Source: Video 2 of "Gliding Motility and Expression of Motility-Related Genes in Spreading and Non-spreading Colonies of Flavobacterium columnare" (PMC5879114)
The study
The authors compare three colony types of strain B067 of this fish pathogen: rhizoid (Rz), soft (S) and rough (R). They grow them at different nutrient levels, film cells and colony edges, and measure expression of genes linked to motility and to the type IX secretion system.

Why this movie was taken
It records individual Rz cells grown on 2xN Shieh agar (peptone and yeast extract doubled). Cells were scraped from the plate, suspended in 2xN Shieh liquid and filmed in a chambered slide. Imaging was on a laser scanning confocal microscope (488 nm laser, 60x water immersion objective). The picture is a single greyscale panel; no fluorescent marker or stain is mentioned. Playback is sped up 4 times; the frame interval is not given and no clock is printed. Scale bar 10 µm.

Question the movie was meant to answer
What do individual Rz cells from high-nutrient agar do over time, and if any change position or orientation, in what manner?

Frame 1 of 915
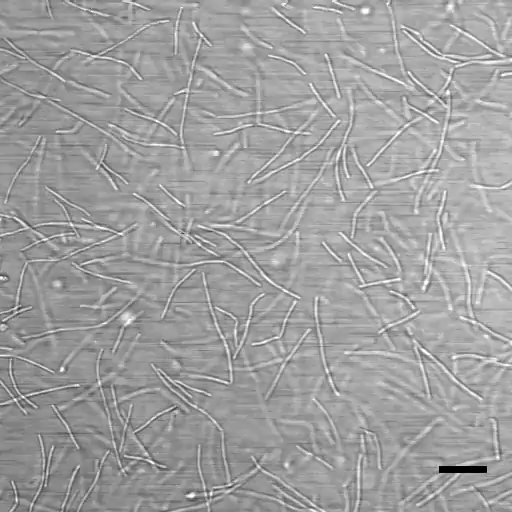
These are individual rhizoid-type *Flavobacterium columnare* cells, slender rods without flagella, suspended in rich broth and settling on glass. In related flavobacteria, gliding depends on a rotary motor in the cell envelope, driven by the proton motive force. It carries adhesins such as SprB along a helical track on the cell surface; when an adhesin grips the substrate, the cell body is pushed along. The type IX secretion system exports these adhesins, so secretion and motility are coupled. The movie asks whether cells raised on doubled nutrients still glide, or instead stay put, pivot on an attached pole or merely drift.

The population is crowded and mostly dispersed, with cells crossing and touching at many angles but no common alignment or organised raft. Lengths range from a few micrometres to well over 10 µm. Several long ones bend sharply at one point, probably at a division site where daughters remain joined end to end, though a septum is not resolved. Sharp cells lie in the focal plane, presumably near the glass, while blurred ones lie at another depth and may be free or attached by only one end. A single frame cannot show who is moving; gliding would appear as travel along a cell's own long axis, whereas drift would carry neighbours together.

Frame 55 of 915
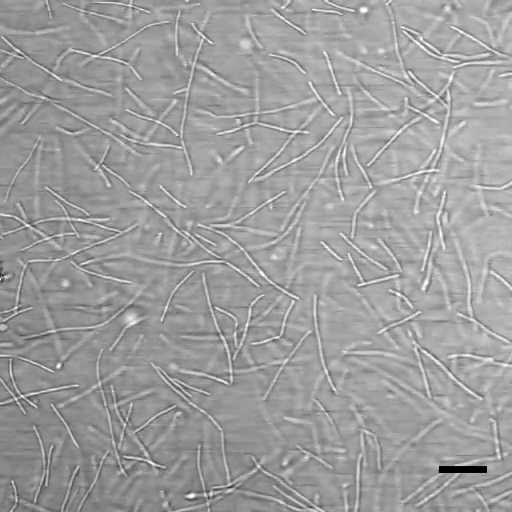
Most cells in the focal plane hold their position, so in this stretch adhesion dominates over gliding. The crossed and bent rods keep nearly the same end points and angles, including the small group of short cells right of centre. Being held at several points along the body would explain this. Adhesins gripping the glass without moving along the cell surface are one possibility; passive sticking is another.

Cells at other depths are the most mobile. Blurred rods change position and angle between stationary neighbours. Because attached cells do not shift with them, this is not stage drift; Brownian motion, weak flow or pivoting on one attached pole could all cause it. Near the lower left, one long, gently bent cell of about 17 µm slides roughly 2 µm toward its upper end, following its own curve, while the short upright rod touching it stays put. That is the best candidate for gliding here. The shift is small against the cell's length, so a loosely held cell being displaced is not excluded.

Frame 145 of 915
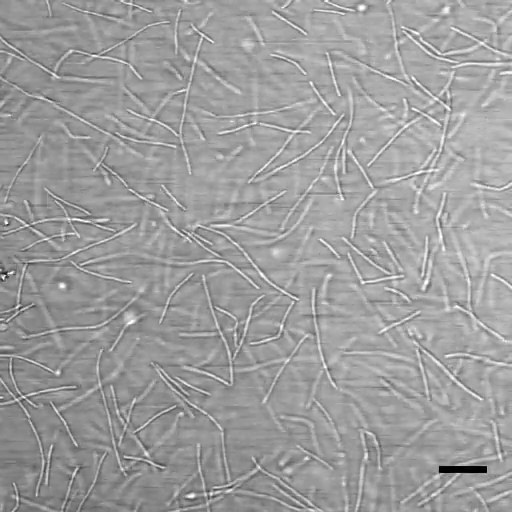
Surface attachment still dominates, and most of the movement seen near the glass is rotation. At upper left, the rod at the far end of a long, kinked pair swings by roughly 10-15° about its contact point, while its partner keeps its line. This fits a flexible joint between daughters, or an attached pole with the rest of the body free. In the small group right of centre, one short rod rocks to a new angle and partly back. A rod appears beside the upper end of a long upright cell near the centre and stays there, slightly blurred, so it is probably held without lying flat.

Two long cells also slide along their own axes. The bent cell at lower left advances another 1.5 µm or so in the same direction as before, with both ends moving together. Near the right edge, a slanting rod about 12 µm long slides roughly 1.3 µm toward its upper end across an upright cell that does not move. Adhesins pulling on the glass would give such travel; a cell slipping on loose contacts could too. Each step is still far below one body length, so gliding is suggested, not shown.

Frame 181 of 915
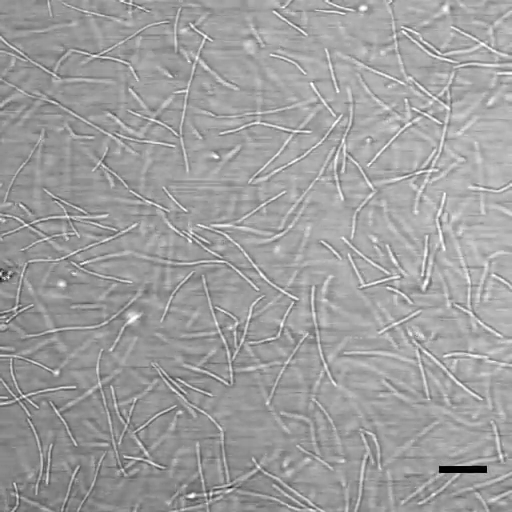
Attachment still holds most of the population, and much of what moves near the glass turns rather than travels. In the crowded group at the left edge, one short rod lies about 20° shallower than before while its lower end stays close to the same spot, as expected of a cell gripped at one pole. Smaller tilts of about 5° in a long slanting rod below centre and in the V-shaped pair right of centre are close to thermal wobble on a flexible attachment. The frames cannot separate that from weak pulling by adhesins.

The slanting rod near the right edge keeps sliding toward its upper end, by about another 1 µm, while the upright cell it crosses stays in place. Repeated movement one way fits slow gliding better than rocking on a slack grip. The bent cell at lower left, in contrast, barely advances, so any pull on it is intermittent.

The blurred cell beside the long upright rod is still there, supporting the earlier reading that it is tethered without lying flat. Turnover continues elsewhere: a horizontal rod below centre has faded from focus and another appears at left, with no path linking them, so cells are probably exchanging with the liquid.

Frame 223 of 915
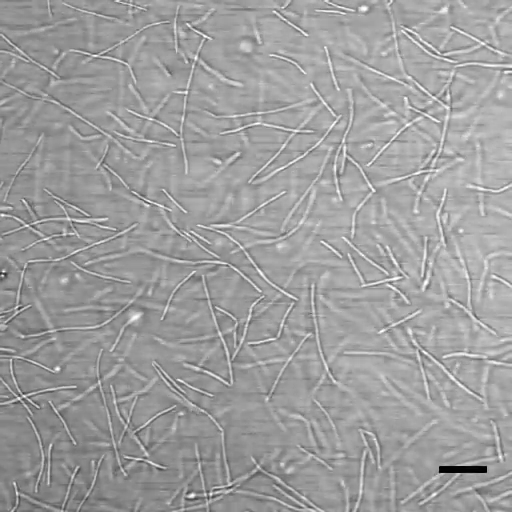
Most cells remain anchored, but two long cells shift lengthwise in different directions. Near the right edge, the slanting rod moves another 1.3 µm toward its upper end, both tips together, and has now covered about 4 µm since the start, a third of its length, without turning back. The upright cell it crosses and the long rods nearby keep their places, so shared drift cannot explain it. This steady one-way travel is the best candidate for gliding so far.

At the centre, a long, kinked chain shifts roughly 1 µm toward its sharply focused tip, with its outer arm, bend and tip all moving the same way, mostly in the later part of the interval. A swing about one attached pole would not move all three this way. Adhesins pulling against the glass could, but so could a loosely attached chain slackening: its outer arm is blurred, so probably lifted off the surface.

In the crowded group at the left edge, a short rod that was faint is now sharp at nearly the same angle, so it has probably tipped or settled toward the glass.

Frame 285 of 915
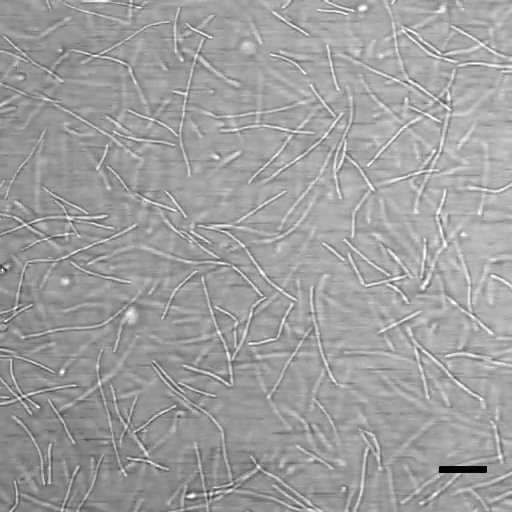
The surface population stays largely anchored, with much of its remaining freedom rotational. The rod carrying a bright end, left of centre, turns about 10° while its lower pole hardly moves. Its bright end blurs and enlarges, so it has probably tipped away from the glass on a polar attachment. The long bent cell at lower left loosens more: its upper part lifts out of focus midway and returns swung about 15° outward, while its lower end moves about 2 µm the other way and upward. It has let go over much of its length and turned about its middle, and its lower end again ends up further along the path it was following.

A blurred rod arrives from the liquid at upper right early in this interval. It then stays in place and rocks between shallower and steeper angles, as a loosely tethered cell would under thermal motion.

The central kinked chain continues the same way by about 0.5-1 µm, until its tip reaches the end of a neighbouring chain. Continued one-way travel keeps it a gliding candidate. A jointed chain left of centre also shifts about 1 µm along its length while a short neighbour stays put. The slanting rod near the right edge, by contrast, has almost stopped.

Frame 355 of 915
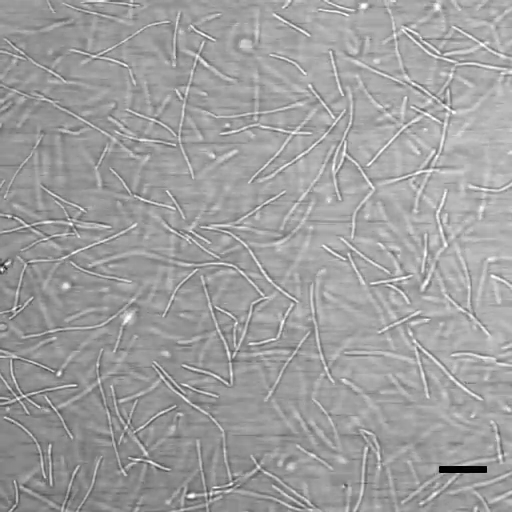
Attachment still fixes most cells, but their contacts with one another prove less permanent. The V-shaped pair right of centre comes apart late in this interval: a gap of about 1.5 µm opens at its apex while the first arm holds its place. The other rod moves away along its own axis, its near and far ends both shifting by more than 1 µm the same way. It has slid off as a whole, driven by adhesins or slipping on a loosened grip. Daughters could be completing separation here, or two touching cells may have lost contact; without a resolved septum, I cannot tell which.

At lower left, the long bent cell, back in focus, slides another 1.5 µm along its curve while the upright rod beside it stays put. It has now moved about 7 µm since the start, always toward the same end. A slack grip rocking to and fro would not add up like this, so slow, intermittent gliding is the simpler reading.

At left, one long rod's free end swings about 2 µm to lie against its neighbour, which is sideways bending, not travel. The outer arm of the kinked chain at upper left is now sharp only near its bend, so it has probably tipped away from the glass; thermal motion could explain both.

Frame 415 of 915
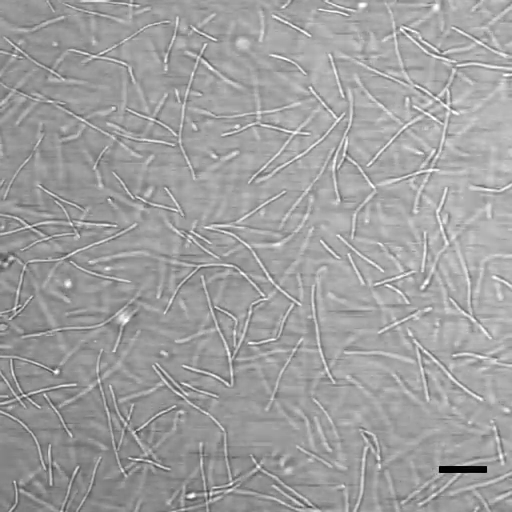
Attachment still holds most cells, but several now shift along their own axes, in different directions. The bent cell at lower left slides another 1.7 µm along its curve and its leading end leaves the field. Its trailing end has now advanced about 9 µm since the start, just over half its length, while the upright rod beside it has stayed put. This is the strongest case for gliding so far.

A slanting rod below centre slides about 1.5-2 µm toward its lower end and steepens slightly. A jointed chain left of centre moves about 1 µm lengthwise, until its tip reaches a short neighbour that has shifted slightly the other way. Shared drift or flow cannot explain these opposing motions. Gliding along the glass could, but for these two so could slack attachments, since each shift is well below one body length.

The gap in the former V-shaped pair widens to about 2.5 µm as the departing rod moves a little further along its axis, so the cells are no longer linked there. Just below, a rod keeps its lower tip fixed while its other end gains over 2 µm of sharp length late in the interval. That is too abrupt for growth; a tilted end or jointed daughter has probably settled into the focal plane.

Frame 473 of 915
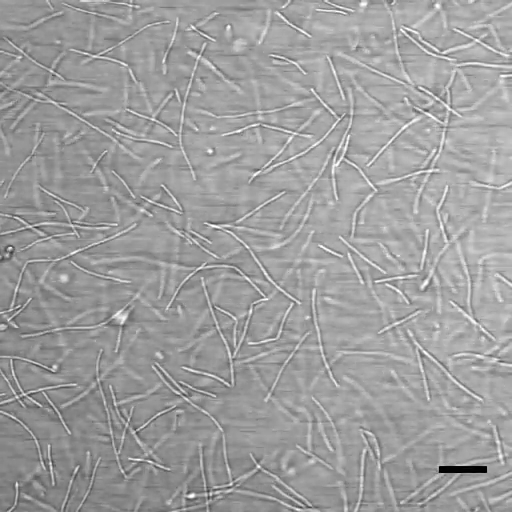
Attachment still holds most of the population, and one of the better gliding candidates loses ground. The slanting rod below centre, which had slid toward its lower end, now moves back by roughly 1.5 µm: both tips shift toward its upper end, and the rod tilts about 5° shallower. The long upright cell beside it moves slightly the opposite way, so shared drift is unlikely. A cell rocking within slack attachments would go out and back like this. Reversals also occur in gliding flavobacteria, so motor activity is not excluded, but there is still no net travel.

In the small group right of centre, one short rod turns about 20°, gradually and mostly in the second half of the interval. Its midpoint stays nearly fixed while its two ends swing opposite ways, so its main grip is probably near mid-body, unlike the polar pivots seen earlier. Thermal motion or weak adhesin pulling could turn it. Neighbouring rods barely reorient, so the turn is local to that cell.

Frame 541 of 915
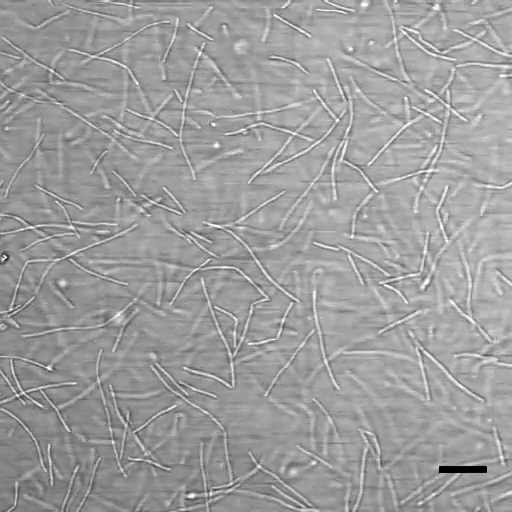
Attachment still holds most cells, but in the small group right of centre two neighbours move differently. The short rod slides about 1 µm toward its outer tip early on, then turns roughly 10° shallower. The longer rod beside it moves 1-1.5 µm toward its lower end, also turning by up to 10°, mostly in the first half. They finish nearly tip to tip, then hold. The opposing shifts rule out shared drift; adhesins pulling on the glass could drive them, as could relaxation on loose tethers. Their meeting does not show that they adhere to each other.

Left of centre, a curved rod about 12 µm long slides a further 1.3 µm toward its upper tip. It has come about 3 µm the same way over recent intervals, sliding across the central chain while the long rod beside it stays put, which fits slow gliding better than rocking. The slanting rod below centre continues about 1 µm toward its upper end, to about where it started or slightly beyond, so its net travel remains small.

Also left of centre, the rod beside the bright spot swings about 20° while its lower end shifts by under 1 µm, and more of its upper part comes into focus, consistent with polar attachment.

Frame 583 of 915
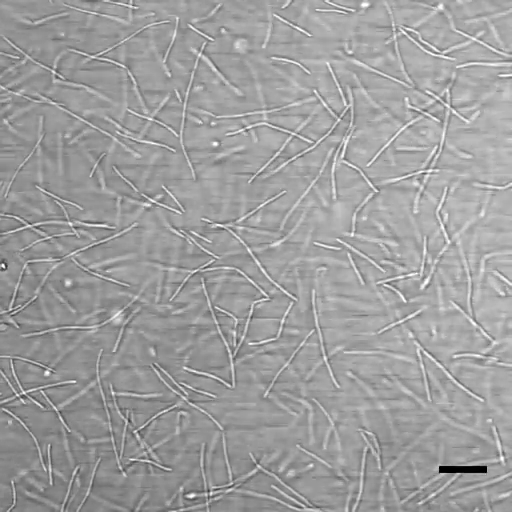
Attachment still holds most cells, but the tip-to-tip contact right of centre proves temporary. The longer rod moves back toward its upper end by about 1.5 µm, mostly in the first half of the interval, and then holds. The shorter rod stays in place, so the longer one's upper tip now lies above it instead of meeting it. This nearly undoes the earlier shift, favouring rocking within slack attachments, although a gliding cell that reverses could trace the same path. The contact was evidently too weak to hold the pair together. The slanting rod below centre also stops, adding no net travel to its case for gliding.

Lifted cells also return toward the glass. The outer arm of the kinked chain at upper left is sharp again along much of its length, and a jointed neighbour also sharpens. The earlier tipping was therefore reversible, as expected of a flexible joint or partial attachment. Sustained gliding remains unproven.

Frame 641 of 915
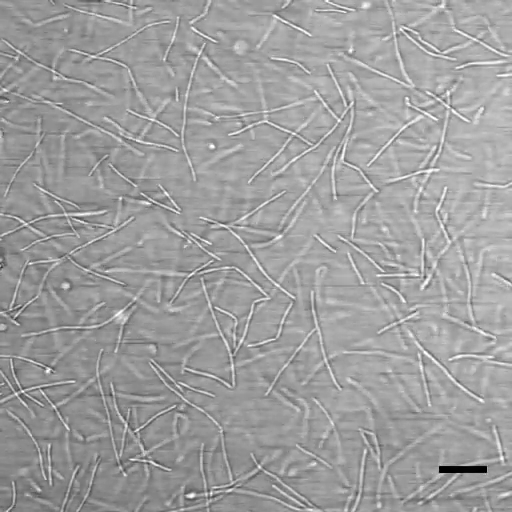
Attachment still sets the behaviour: cells turn about fixed points instead of travelling. In the small group right of centre, the short rod steepens gradually by about 25° while its midpoint barely shifts, again pointing to a grip near mid-body. The longer rod that met and left it holds its place, so their movements are not coupled. Just below, another rod levels by about 12°. At lower right, a rod becomes roughly 15-20° shallower as its upper end moves about 3 µm and its lower end stays nearly fixed, as expected of polar attachment.

At left, a long rod's outer part swings about 3 µm off the cell it lay along, leaving both visible. This is probably the rod that swung against its neighbour earlier, so that contact did not bind them.

Thermal motion on loose tethers suffices, though weak adhesin pulling could contribute. The slanting rod below centre gains almost nothing, so sustained gliding remains undemonstrated.

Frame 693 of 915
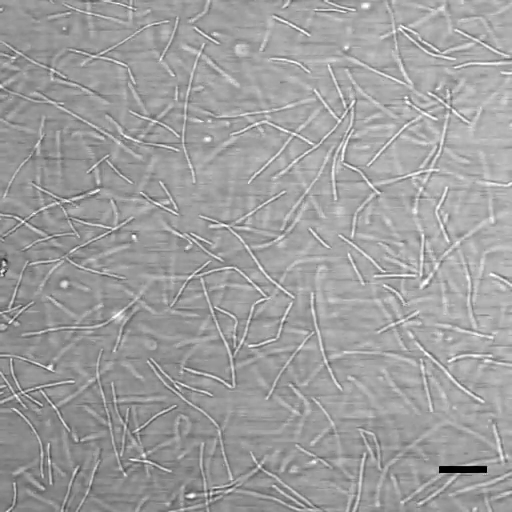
Attachment still holds most cells, and free parts of cells swing or lift around their grips. At left, the long rod that had come off its neighbour keeps swinging the same way: its outer tip moves another 4-5 µm while the inner end stays close to its place. At lower right, the long rod that had begun to level turns by another 10-12° about its fixed lower end, its upper end blurring as it sweeps, as expected of a cell gripped at one pole with the rest off the glass. The long cell with a bright, anchored pole also becomes shallower, and more of its free length sharpens as it tips toward the focal plane. The outer arm of the kinked chain at upper left blurs again, so it probably lifts and settles repeatedly.

Right of centre, one short rod slides gradually about 1.5 µm along its own axis, keeping nearly the same angle while the adjacent long rod barely moves. Both its tips shift equally and its length stays the same. That rules out shared drift and suits slow, adhesin-driven gliding, but at roughly a third of its length, slack in the attachments remains possible. The slanting rod below centre slips slightly back toward its lower end, further weakening its case for gliding.

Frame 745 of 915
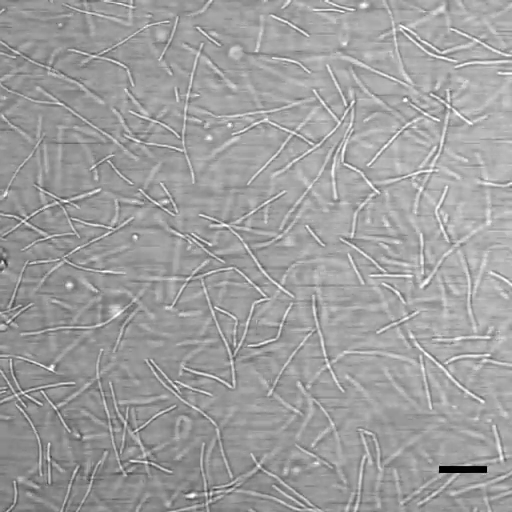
Attachment still dominates, but one short rod keeps travelling. Right of centre, it slides about another 1.1 µm along its axis, both tips moving equally, in the same direction as in the previous interval. It has now gone about 2.6 µm, nearly half its length, without turning back, while neighbouring cells keep their places. That favours slow gliding over play in fixed contacts. A nearly horizontal rod close to the anchored bright-ended cell also moves about 0.8 µm lengthwise. The slanting rod below centre changes direction again: both its ends move about 1 µm toward its upper end, after slipping the other way, which favours slack attachments, although a gliding cell that reverses often would also gain little ground.

At lower right, the long pivoting rod turns a further 15° to lie horizontal, and its free part sharpens, so it has probably come down onto the glass.

Cells also keep changing depth. Left of centre, the bright end beside the long curved cell blurs and dims while the adjoining rod sharpens, so that end has probably tipped out of focus again. Midway through the interval a blurred rod appears between the arms of a small V-shaped group and remains there, probably tethered from the liquid.

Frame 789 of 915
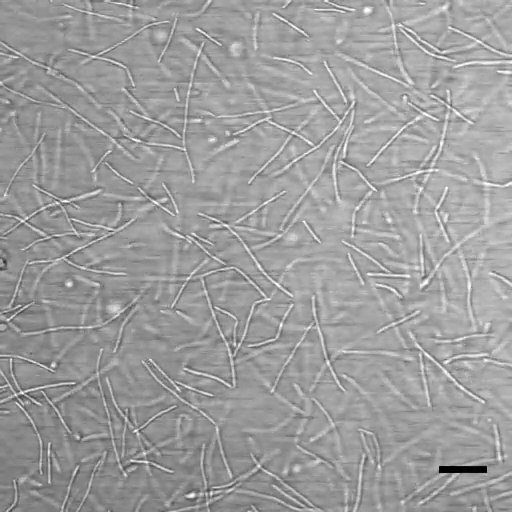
Attachment still fixes most cells, and the clearest other changes are turns and changes of depth. In the group right of centre, a short curved rod holds its angle for most of the interval, then levels by about 10-15°; its upper end moves roughly 1 µm and its lower end less, so its grip is probably nearer that lower end. At left, a short rod steepens by about 15-20° around a nearly fixed midpoint, while the rod it had been touching keeps its angle. Thermal motion on loose tethers suffices for both, though weak adhesin pulling could contribute.

The short straight rod right of centre goes on sliding, by about another 1.1 µm along its axis. Over three successive intervals it has moved about 3.7 µm one way, two-thirds of its length, with both tips advancing together. Rocking on a slack grip would not add up like this, so it is now a good candidate for slow gliding, although the motor itself is not seen. The slanting rod below centre shifts by less than about 1 µm.

The bright-ended cell keeps its anchored pole, but more of its free length sharpens late, extending the earlier tipping toward the focal plane. A long blurred rod now lies across the small V-shaped group at left, probably still off the glass.

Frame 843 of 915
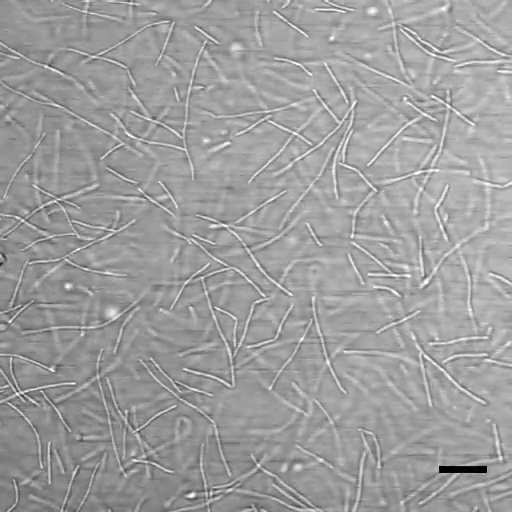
Attachment still holds most cells, but one short rod at left makes the largest lengthwise shift within one interval. The rod that had just steepened slides about 3 µm toward its upper end, half its length, and levels by about 15°. It stays sharp and can be followed throughout: it advances steadily over roughly the first three-quarters of the interval, then stops once its tip reaches a long kinked pair. Its neighbour levels by only about 10° and the next rod stays put, so this is not shared drift. Adhesin-driven gliding would explain a smooth run that ends at an obstacle; a grip slipping while the cell turns is still possible.

Right of centre, the short rod that had been advancing slides back by about 0.8 µm, as gliding cells can when they reverse, or as a cell would when its grip slackens. The longer rod that earlier met it slides toward its lower end again, by 1-1.5 µm, mostly in the first half, then stops. For this longer rod, repeated reversal with little gain favours play within slack attachments.

A horizontal rod farther right sharpens, as expected of a tethered cell settling toward the glass.

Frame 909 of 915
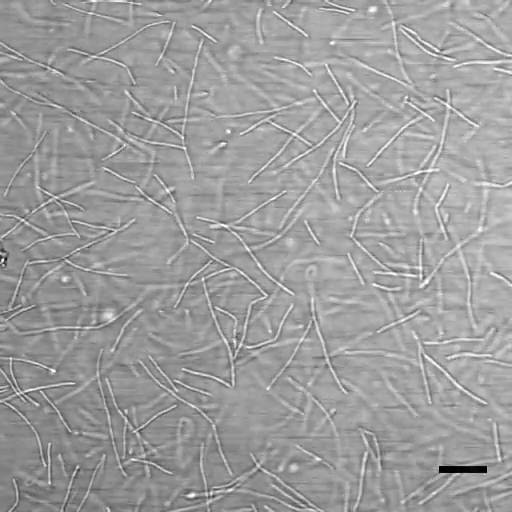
Attachment still holds most cells to the end of the movie, with free parts tipping and turning around their grips. Left of centre, a blurred jointed cell sharpens late into two arms meeting at a bend, so a tethered cell has probably settled onto the glass. The rod by the bright spot does the reverse: part of its length fades as it probably tips away.

The short rod at left that slid half its length adds less than 1 µm. A nearby rod slides about 1.5 µm toward its upper end, but the rod between them shifts slightly the same way, so local flow is possible alongside gliding or slack. The horizontal rod near the bright-ended cell moves about 1 µm lengthwise, and the one that had levelled at lower right slides about 1 µm the opposite way, toward its former upper end.

Across the movie, most high-nutrient cells stay attached, pivot or tip, which thermal motion could explain. A minority covered real distance along their own axes: the short rod right of centre ends about 5.5 µm from its start, roughly its own length, and the long bent cell at lower left advanced about 9 µm earlier. Neighbours held still meanwhile, so slow, intermittent gliding by some cells is the likeliest reading.

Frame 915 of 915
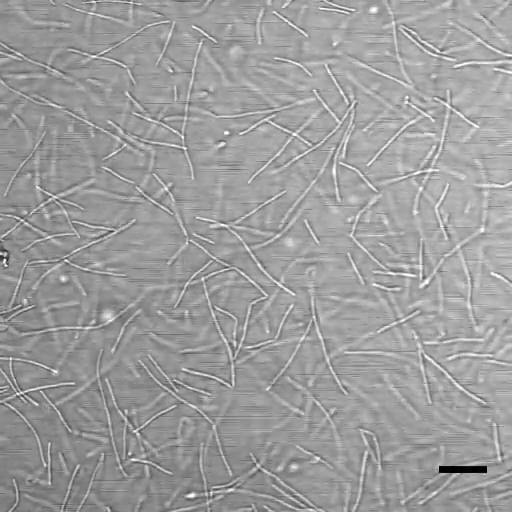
Attachment persists to the last frame. Over these few frames the sharply focused rods near the glass keep their end points, bends and angles, including the branching group below centre and the long slanting cells. None gains measurable distance along its axis, which is expected over so short a time at the pace seen earlier and does not show that gliding has ended.

The changes are mainly among cells off the focal plane. Left of centre, small out-of-focus cells show a brighter end and a faint tail that lengthens and shortens from one frame to the next, as expected of cells wobbling about one tethered pole. Other faint rods shift among stationary neighbours, including one above the long curved cell at left, as free or loosely tethered cells would under Brownian motion or weak flow.

This contrast supports the earlier reading that contact with the glass restrains these cells. Whether the motors of the cells that stay still are idle, stalled or pulling against fixed adhesins cannot be told from their positions alone.

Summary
Rhizoid-type cells hold to the glass at one or more grips, and their free parts turn, bend and tip. In related flavobacteria, motor-driven adhesins turn such grips into gliding (PMC8986121); neither motor nor adhesins are visible here. Frame times are unknown, so I give frame numbers. From frame 1 to 915 many rods and jointed chains keep their places. Between frames 145 and 843, cells pivot by 10-30° at a pole or near mid-body, cell contacts form and break, and rods come in and out of focus.

A minority travel along their own axes, in short one-way runs with pauses and reversals. A 17 µm bent cell at lower left advances about 9 µm between 1 and 415. A 12 µm rod near the right edge slides about 5 µm between 1 and 285, then pivots to horizontal (583-745). A curved rod left of centre moves 3-4 µm (355-583). A short rod right of centre moves 3.7 µm one way (641-789), at a constant 5.5 µm length, and ends 5.5 µm from its start. Another at left slides 3 µm (789-831), then stops against other cells.

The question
The movie answers largely. Most cells near the glass stay attached; those that change mainly pivot, bend or tip. Some lengthwise shifts only go out and back (slanting rod below centre, 355-541). A minority gain net distance, up to about half or one body length, moving lengthwise in different directions while touching or nearby cells keep their places. The field as a whole does not drift. This rules out stage drift, is hard to explain by slack grips, and fits slow, intermittent gliding. Repeated release and regripping with thermal motion is not fully excluded. Blurred cells move more freely, probably carried by Brownian motion or weak flow. Without a time scale, a speed cannot be given. In the companion low-nutrient movie the cells are sparser and shorter, and many also change place or angle while some stay put; I did not count either population.

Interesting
1. A few cells travel while neighbours stay held. Motility may differ between cells, or these may grip less firmly. I am confident of the displacements, less so of the cause. Continuous tracking with timestamps, a proton-motive-force inhibitor and a gliding mutant would test it.

2. Some rods turn about a pole, others about mid-body (473, 641). The bent cell lifted and swung midway through its travel (259-285), then slid on. Grip position may differ and change, perhaps reflecting where adhesins sit. I am fairly confident of the turns, not of the molecules. Labelled adhesins and interference reflection imaging of contacts would show whether the pivots match.

3. A blurred cell near the lower left is hooked by frame 355, closes into a loop between 541 and 641 and stays looped to 915. A tethered cell near the centre also hooks and shows a ring-shaped end by 843. Starved *F. columnare* curl into circles and coils, and straighten when fed (PMC3517764), so loops in rich broth could be stressed cells, or merely flexible cells folding on their tethers. My confidence in the cause is low because both are out of focus. Membrane and viability dyes with a z-stack, counted across nutrient levels, would distinguish these.

